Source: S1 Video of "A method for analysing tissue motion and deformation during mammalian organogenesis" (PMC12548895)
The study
The authors film cultured mouse embryos by two-photon microscopy during early heart formation (dataset about E7.75 to E8.25) and use image registration to compute how the heart muscle tissue (myocardium) moves and deforms.

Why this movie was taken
It sets one live recording (embryo e01) beside the computed model of its myocardial surface. In the frames the live 3D view is on the left and the model on the right (the caption states the reverse). The genotype of e01 is in a table not seen here; the colours fit Nkx2.5-GFP (green, cardiac reporter) with randomly labelled tdTomato cells (red, tamoxifen-induced). The model is a mesh segmented by hand at the middle time point and carried forward and backward by the registration; dots appear to be mesh points. What the dot colours encode is not stated. The icon at top left appears to show viewing direction. The printed clock runs from 0:00 to 3:06 h. There is a scale bar at lower left; its label is hard to read.

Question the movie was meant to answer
How do the tissue and its surface model move and change shape over the recording, and how do the two compare?

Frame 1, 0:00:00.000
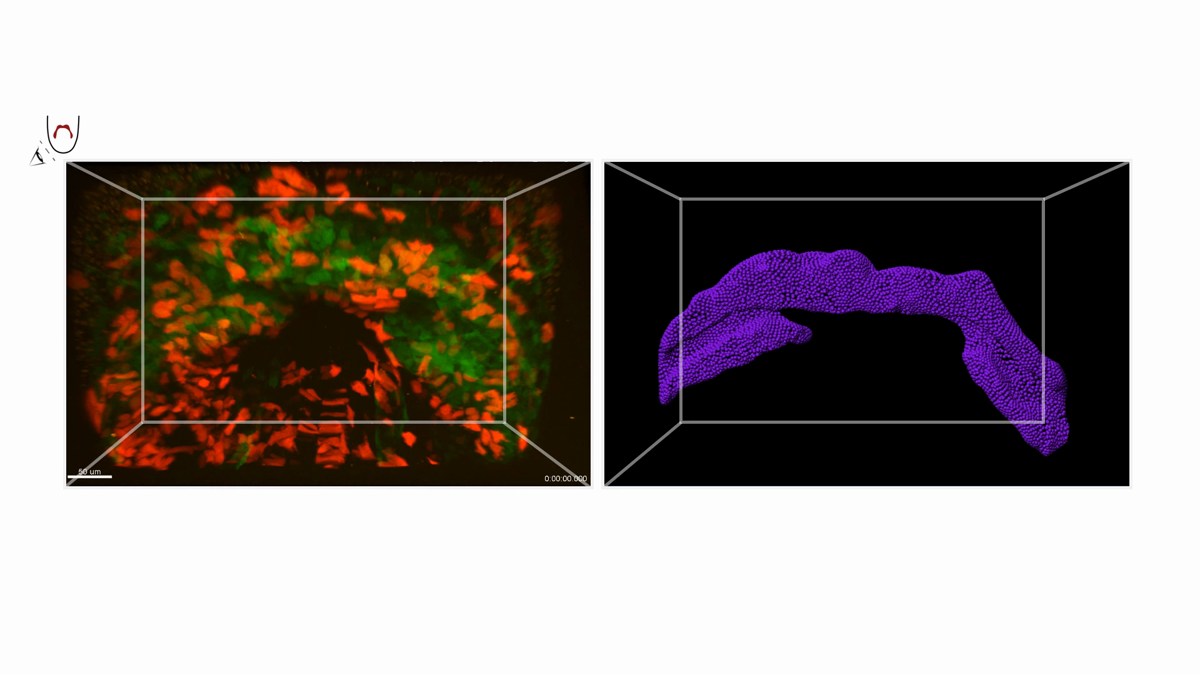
The embryo is building its first heart muscle from the cardiac crescent, an arch of mesoderm that spans the midline in front of the opening foregut and continues into a limb on each side. In mouse embryos of this age, crescent progenitors differentiate into an epithelial myocardium. As the underlying endoderm folds to form the foregut, this sheet bulges and is remodelled toward a linear heart tube, while second heart field cells lie alongside and join later.

Here GFP, probably reporting Nkx2.5, marks the arch and both limbs, so cardiac identity is already established but no closed tube is evident. Scattered tdTomato cells, some overlapping the GFP domain, serve as landmarks for tissue motion; others lie outside it, so this label is not heart-specific. The dark recess under the arch is probably the foregut entrance. Below it, tdTomato cells stretched across the midline in a ladder-like row may be notochord or midline endoderm.

The model isolates the myocardium as a continuous arch with two unequal-looking limbs, though oblique viewing may exaggerate that difference. Because it was segmented at mid-recording, its shape now is a backward prediction. The experiment asks how this tissue moves and deforms over three hours, and whether registration follows it.

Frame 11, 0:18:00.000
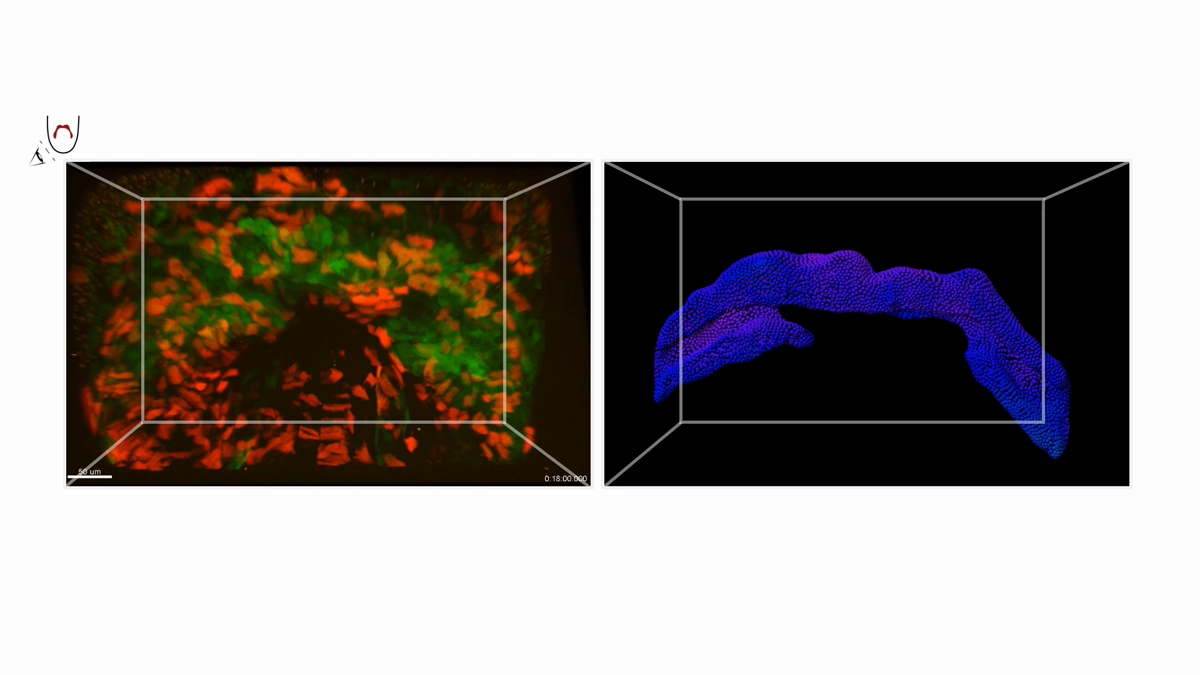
The myocardium is deforming slowly as a coherent sheet: over 18 minutes, tdTomato cells along the arch and beside the presumed foregut recess keep their neighbours and shift only slightly. This argues against extensive cell mixing so far and gives registration reliable landmarks. Nkx2.5-GFP holds almost steady in the arch and limbs, so no burst of cardiac differentiation is visible. It stands out more only because tdTomato dims by roughly a tenth along the arch, probably through bleaching.

In the model, the limb tips move slightly outward, by a few micrometres, while the middle of the arch barely shifts, so the arch widens a little, possibly as the tissue spreads around the foregut or the embryo moves as a whole. The mapped value starts uniform and then changes gradually, most clearly in the distal limbs and one shoulder and less near the midline and in the fold of one limb. It is therefore probably measured relative to the first time point, as displacement or cumulative deformation. No tube closure is visible.

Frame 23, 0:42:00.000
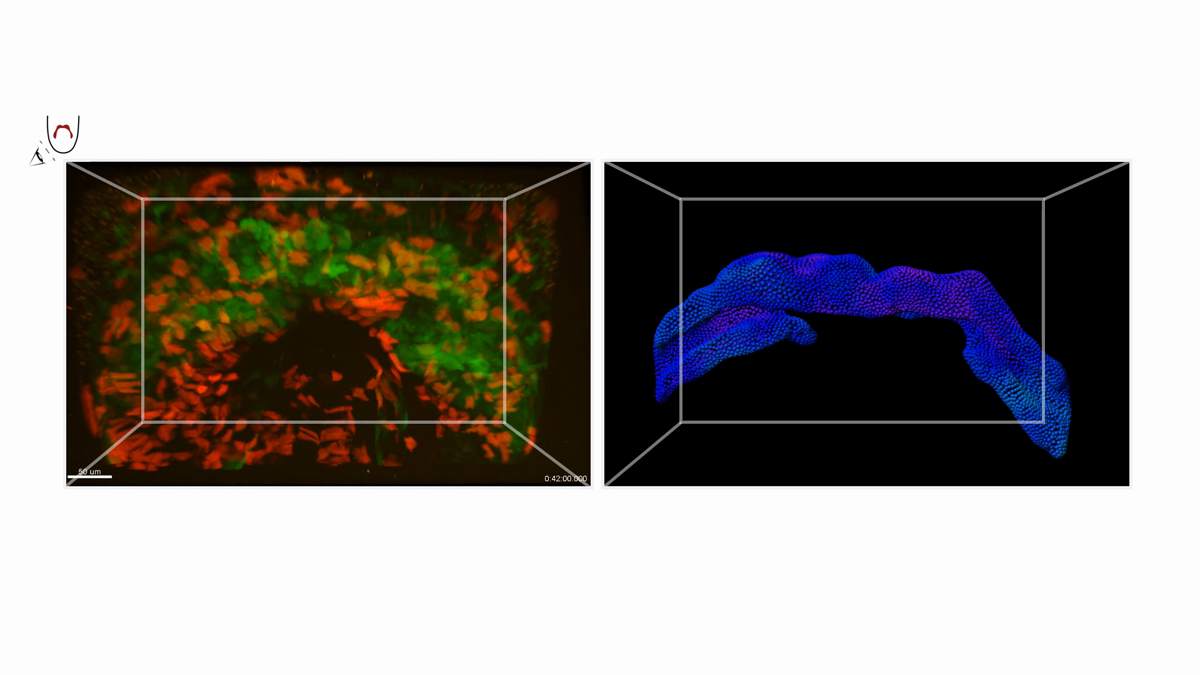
The myocardial sheet is still moving mostly as one coherent tissue, with its two limbs changing most and part of the arch acting almost as a pivot. In the model, the mapped value climbs steadily in the distal limbs and in the shoulder above the folded limb, yet falls back near the opposite shoulder, while the arch outline hardly changes. A value that can fall fits displacement from the start, or a signed or reversible strain, better than ever-accumulating deformation, which weakens that part of my earlier reading. Slight tilting of the whole embryo could give a similar pattern.

In the embryo, tdTomato cells along the arch and foregut rim keep their neighbours, so extensive rearrangement remains unlikely over 42 minutes. Nkx2.5-GFP stays strong in the arch and limbs, so cardiac identity is maintained without an obvious new wave of expression. The tdTomato cells inside the recess look dimmer, but tdTomato has dimmed in the arch and beside the midline as well, probably through bleaching, so this says nothing about the depth of the foregut pocket. No tube closure is visible.

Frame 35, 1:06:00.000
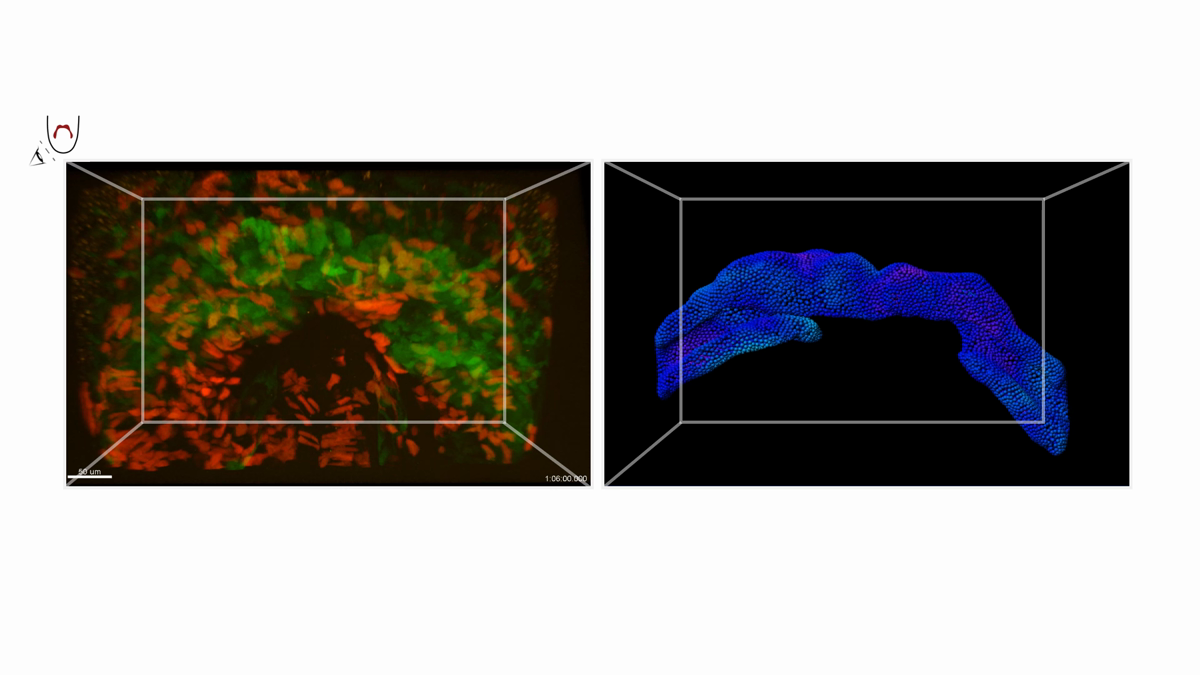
The myocardium is still deforming slowly as a connected sheet, but the change has shifted toward the inner edge of the folded limb. In the model, this inner lobe edges a few micrometres toward the midline and its mapped value rises steadily, as it does along the adjoining shoulder. The opposite limb draws in slightly, so the earlier widening has not continued. This may be an early step in bringing the two limbs together around the foregut, though a small drift or tilt of the embryo could do the same.

The lowest-value zone has shrunk near the midline and shifted from the opposite shoulder into its limb, so the pivot I described is not a fixed anatomical anchor.

In the embryo, tdTomato cells along the arch and foregut rim keep their neighbours, which again argues against extensive mixing in the heart field. The midline behaves differently: the ladder of broad tdTomato cells below the recess becomes a stack of thinner rungs whose ends overlap, and elongated cells appear beside it at the floor of the recess. The midline tissue may be interdigitating across the axis, or tilting so that more of its cells come into view. The arch remains open.

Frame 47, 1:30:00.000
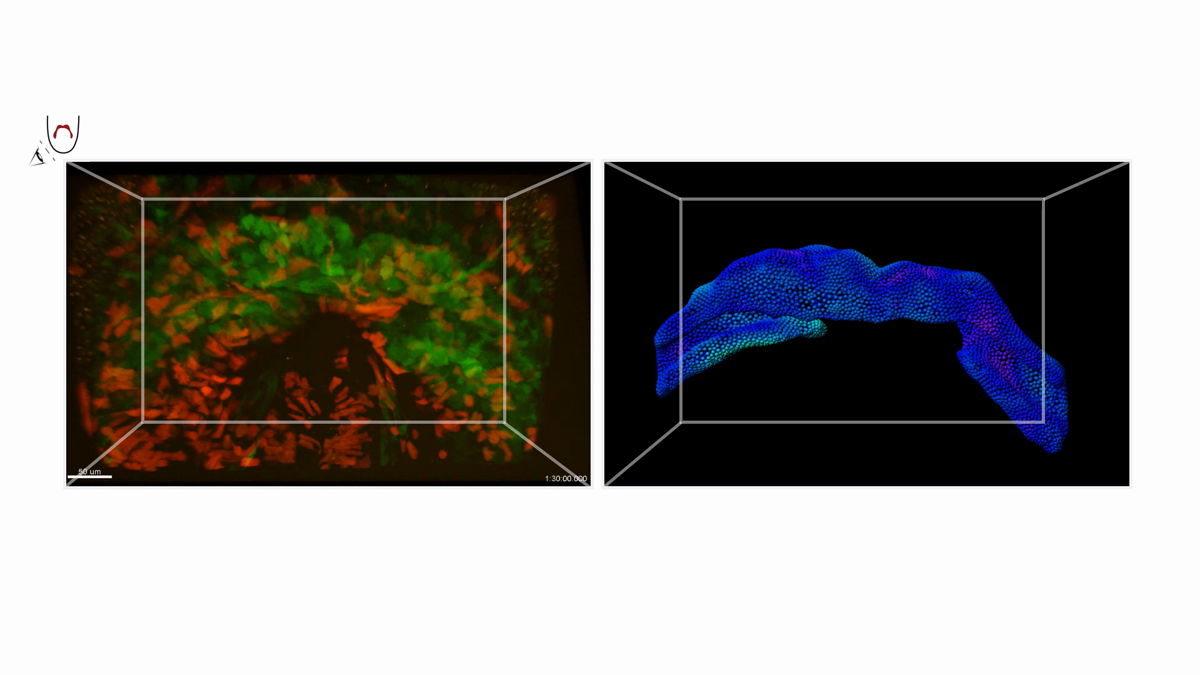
The myocardium is now beginning to bulge: the crown of the arch rises slightly in the model and its Nkx2.5-GFP surface looks more rounded in the embryo. The inner lobe of the folded limb keeps edging toward the midline and carries the highest mapped value, while the lowest values settle in the opposite limb. The two sides are therefore changing unequally, although slight embryo tilt could contribute.

Thin tdTomato cells become clearer along the boundary between the crown and the folded limb, and above the foregut rim. They may be endocardial precursors, or cells aligned along a deepening groove; their shape alone cannot decide. tdTomato cells in front of the arch fade, probably as they leave the imaged volume, so some of the GFP clarity may be better exposure.

The other tdTomato landmarks keep their neighbours. The model is near its hand-segmented time point, so its shape is most trustworthy here. The arch is still open.

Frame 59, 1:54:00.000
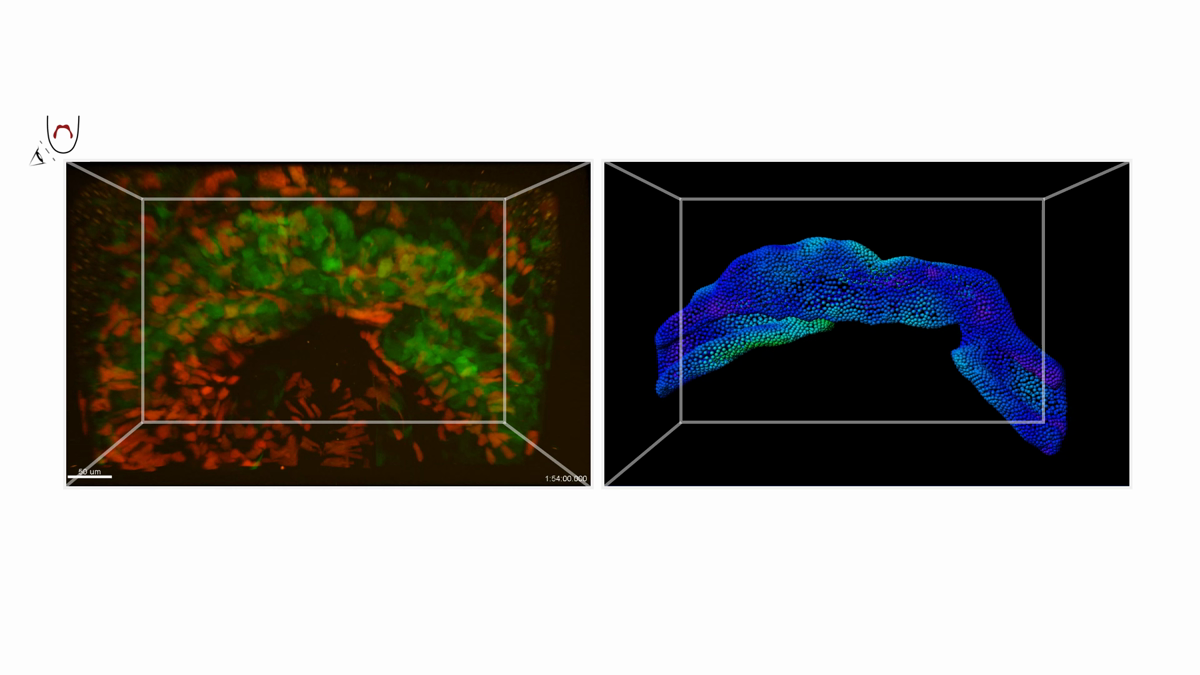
The myocardium keeps bulging, and both limbs are now involved. In the model the crown rises by about another 8 micrometres and its mapped value climbs, as does the inner lobe of the folded limb, whose tip now meets the underside of the arch in this view. The opposite limb's inner edge, among the lowest values earlier, also rises and shifts slightly toward the midline, so the asymmetry is easing. Rising values where the surface visibly moves fit displacement or local stretch. The sheet may be expanding and curling inward around the foregut, though whole-embryo drift could contribute.

In the embryo, tdTomato cells along the arch and foregut rim keep their neighbours, and the rungs of midline cells below the recess stay in place, so the underlying axis has not shifted. tdTomato cells in front of the arch reappear within a single six-minute step, too fast for cell movement, so their earlier fading was loss from the imaged volume. The recess looks emptier mainly because tdTomato keeps dimming across the embryo, and foregut deepening remains unproven. The arch remains open.

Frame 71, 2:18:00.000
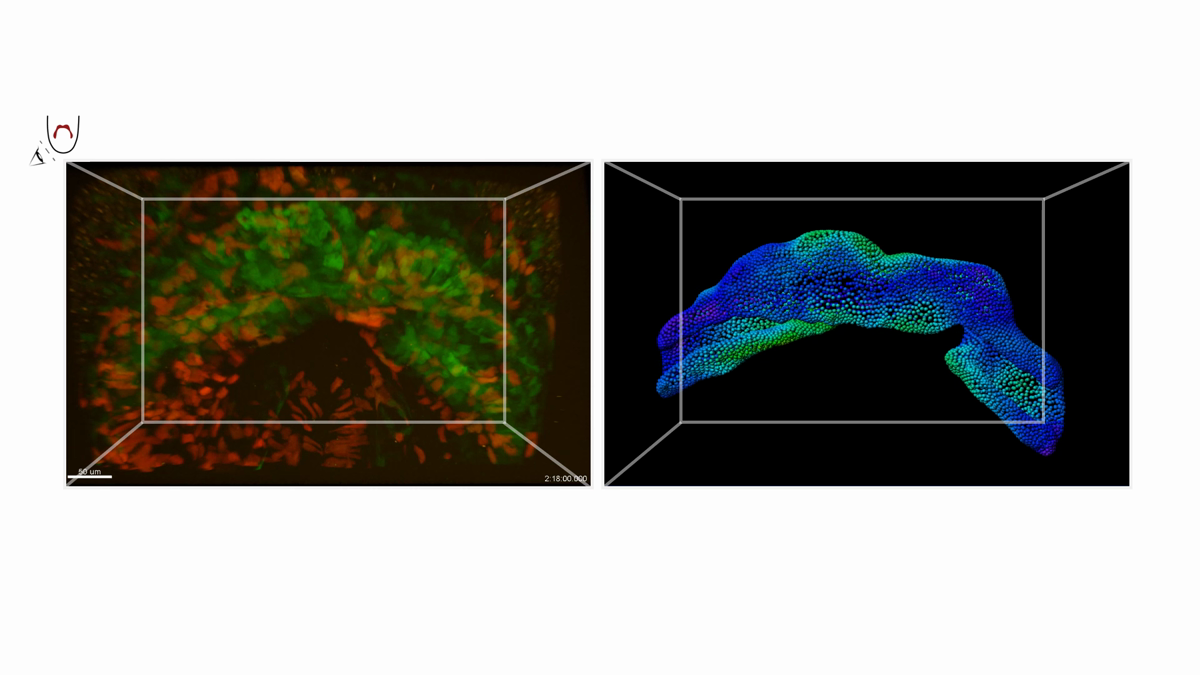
The myocardial sheet is bulging more broadly, and the change looks like expansion rather than drift. In the model the crown keeps rising while the arch's lower rim sinks slightly, especially toward the opposite limb, and mapped values climb along both edges. Movement in opposite directions is hard to explain by whole-embryo shift alone, though tilt could still contribute. The sheet is probably rounding outward as its rims curl around the foregut, by stretching, cell-shape change or both.

The opposite limb's inner edge moves toward the midline, narrowing the notch beneath its shoulder, and its values rise to approach those of the folded limb's inner lobe. The lowest values now lie mainly on the folded limb's outer flank and the opposite limb's tip, which has come back close to where it started.

In the embryo, the Nkx2.5-GFP crown looks fuller and tdTomato neighbours mostly stay together. The exception is a chain of tdTomato cells on the foregut rim beside the opposite limb, which draws out into a thin strand, as expected if the rim is being stretched or turned edge-on. The midline rungs below the recess persist. The arch remains open.

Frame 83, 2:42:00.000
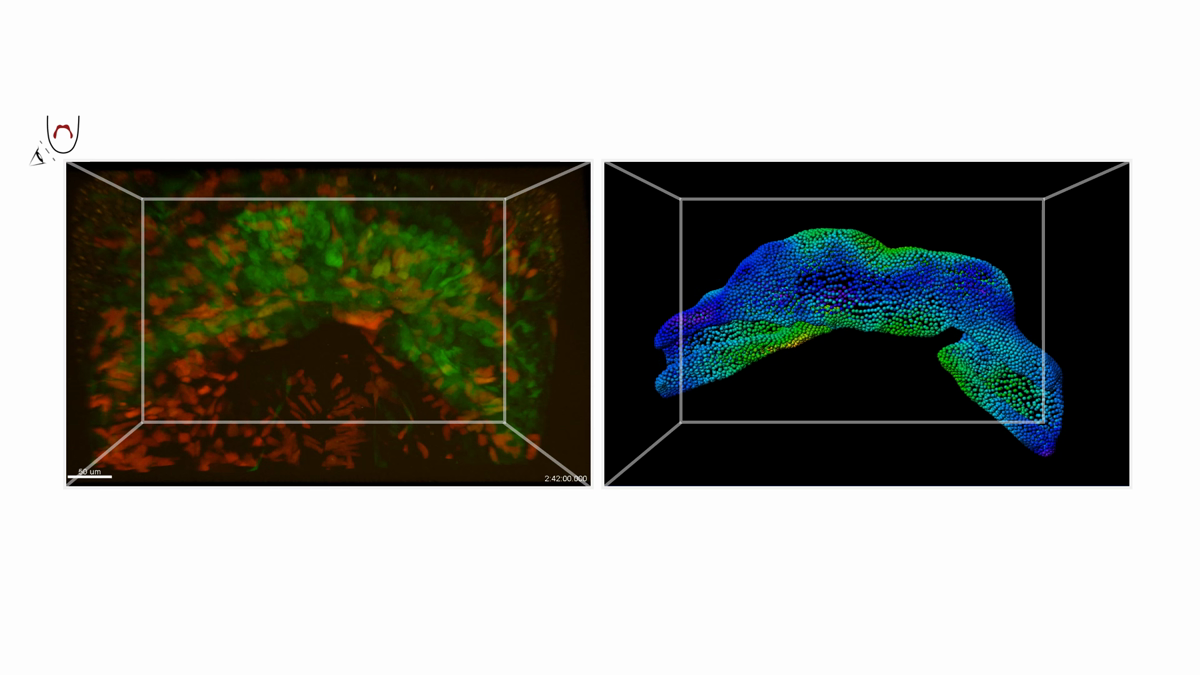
The myocardium is still rounding outward while its inner edges draw toward the midline, and the opposite limb now speeds up. In the model, that limb's inner lobe moves about 8–10 micrometres inward, roughly twice as far as in the previous interval, narrowing its notch as its shoulder bulges slightly outward. Widening on one flank while the inner edge moves the other way suggests local expansion or bending, not simple drift. The crown above the folded limb, by contrast, has almost stopped rising.

Mapped values rise along the crown, lower rim and both inner lobes, peaking where the folded limb's lobe meets the arch. They track how far mesh points have travelled in the view since 0:00, much better than how far neighbouring points have spread, so the value is probably displacement. The arch's front face stays low, then, because it has travelled little while its upper and lower edges moved apart. The few high-valued points among low ones there are probably a deeper layer showing through.

In the embryo, Nkx2.5-GFP cells near the opposite shoulder look elongated, perhaps aligned by tension. The chain of rim cells beside the opposite limb thins further, while the bright tdTomato group at the top of the recess stays together. The arch remains open.

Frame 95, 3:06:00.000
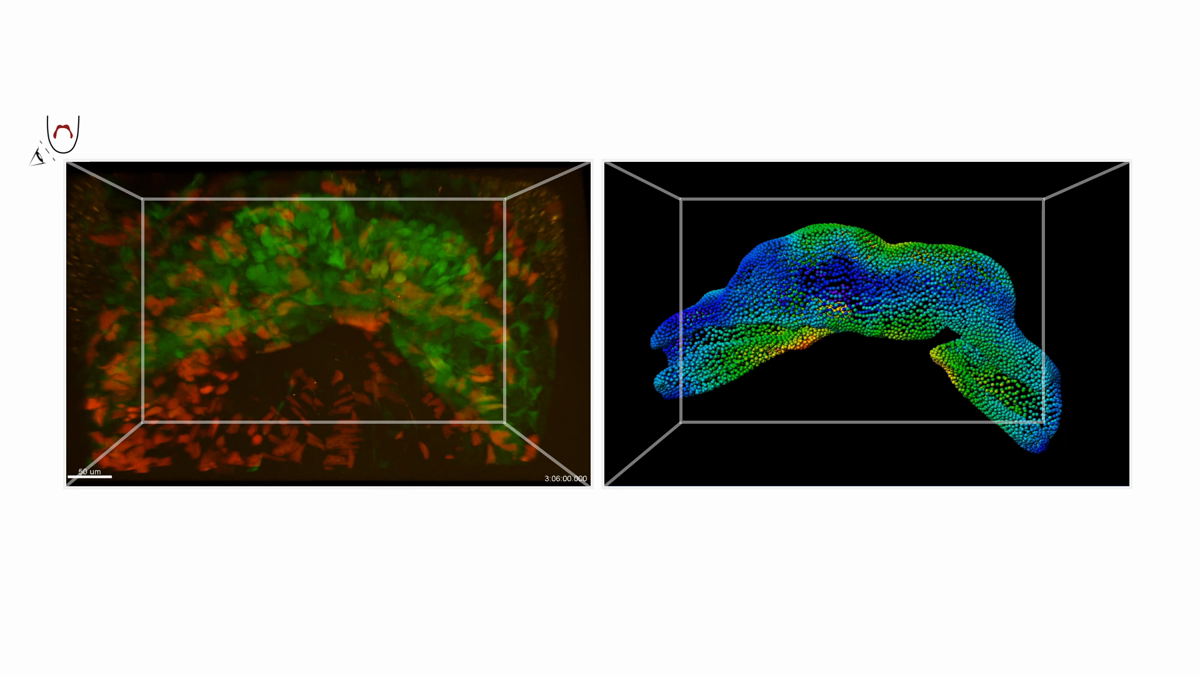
The myocardium ends the recording still expanding outward while its inner edges curl toward the midline. In the model the crown rises about 5 micrometres as the arch's lower rim sinks slightly, and the opposite limb's inner lobe advances again. Since 1:54 that edge has covered roughly 25 micrometres, about 20 micrometres per hour, close to the 12–20 micrometres per hour at which the splanchnic mesoderm moves toward the midline in other cultured embryos (PMC5731822). Its tip now ranks with the folded limb's junction among the highest mapped values. Values also rise across the crown, rim and distal limbs, while the arch's front face remains lowest, as expected of a region that moves little between edges moving apart. This pattern fits bending and stretching around the foregut, though it cannot separate growth from cell-shape change.

The high-valued points in the front face now form a patch near the folded lobe's peak, probably a deeper layer showing through.

In the embryo, the Nkx2.5-GFP crown bulges slightly further, so tissue and model agree broadly. The tdTomato group at the top of the recess stays together, but the chain beside the opposite limb has separated into single cells, so the rim has been locally stretched or has changed its tilt. The arch remains open: the heart tube has not closed.

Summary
The embryo reshapes its cardiac crescent, an arch of differentiating heart muscle around the presumed foregut entrance. In mouse embryos, foregut folding and bulging of this epithelium convert the crescent into a heart tube. At 0:00 Nkx2.5-GFP (probable identity) already marks the arch and both limbs, and it stays nearly steady afterwards, which fits reports that much of this shaping happens without new differentiation (PMC5731822). Until about 0:42 the sheet changes little. From 1:06 to 1:30 the inner lobe of the folded limb extends toward the midline and the crown begins to rise, reaching about 20 micrometres by 2:18 before slowing. The opposite limb's inner edge creeps inward early, moves clearly from about 1:54 and speeds up after 2:18, while the arch's lower rim sinks. By 3:06 the arch is nearly twice as deep in the model's projection, although its span hardly changes. The sheet therefore rounds outward while its inner edges advance, probably by bending and stretching. tdTomato groups in the arch suggest little mixing, as in cell-tracked embryos (PMC13391082), but a chain of cells on the foregut rim thins and separates. The arch is still open.

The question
Partly answered. Tissue and model agree in overall form: the Nkx2.5-GFP arch becomes fuller as the modelled crown rises (1:30, 2:18, 3:06), and both keep an open recess. Opposite movements of crown and rim imply real deformation as well as any drift. The mapped value is unnamed, but it rises and falls with how far mesh points lie from their positions at 0:00 and not with their spreading, so it is probably displacement; the front face is low because it moved little, and strain is not shown. The movie cannot say how accurate the registration is, because cells and mesh points are not overlaid and tdTomato dims throughout, with some cells leaving view.

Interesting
1. The folded limb's lobe reaches the arch by 1:54, while the opposite lobe does most of its travel afterwards. This could be early left-right asymmetry or oblique viewing. In a second embryo from the study (e27) one lobe also tucks under the arch first, yet the other starts nearer the midline, and fixed hearts show clear left-right differences only from the linear tube stage (PMC11357989). Confidence is low. Test: align several embryos to their midline and compare limbs, including embryos with disturbed laterality.

2. The arch deepens without widening: its projected area grows by about 40%, and mesh points spread apart over its front face and inner lobes (0:00 versus 3:06). The myocardium may be gaining surface area directionally, through cell flattening, stretch or inserted cells, or turning toward the viewer. I am fairly confident of the model's change, but not of its cause. Test: label membranes, measure cell area and thickness, and block division.

3. The ladder of midline tdTomato cells below the recess persists, but between about 0:36 and 1:12 its broad cells become thinner, overlapping rungs. Notochord or midline endoderm may be interdigitating to lengthen the axis, or different depths may have come into view. Confidence is low to moderate. Test: track these cells in a fixed volume with endoderm and notochord markers.

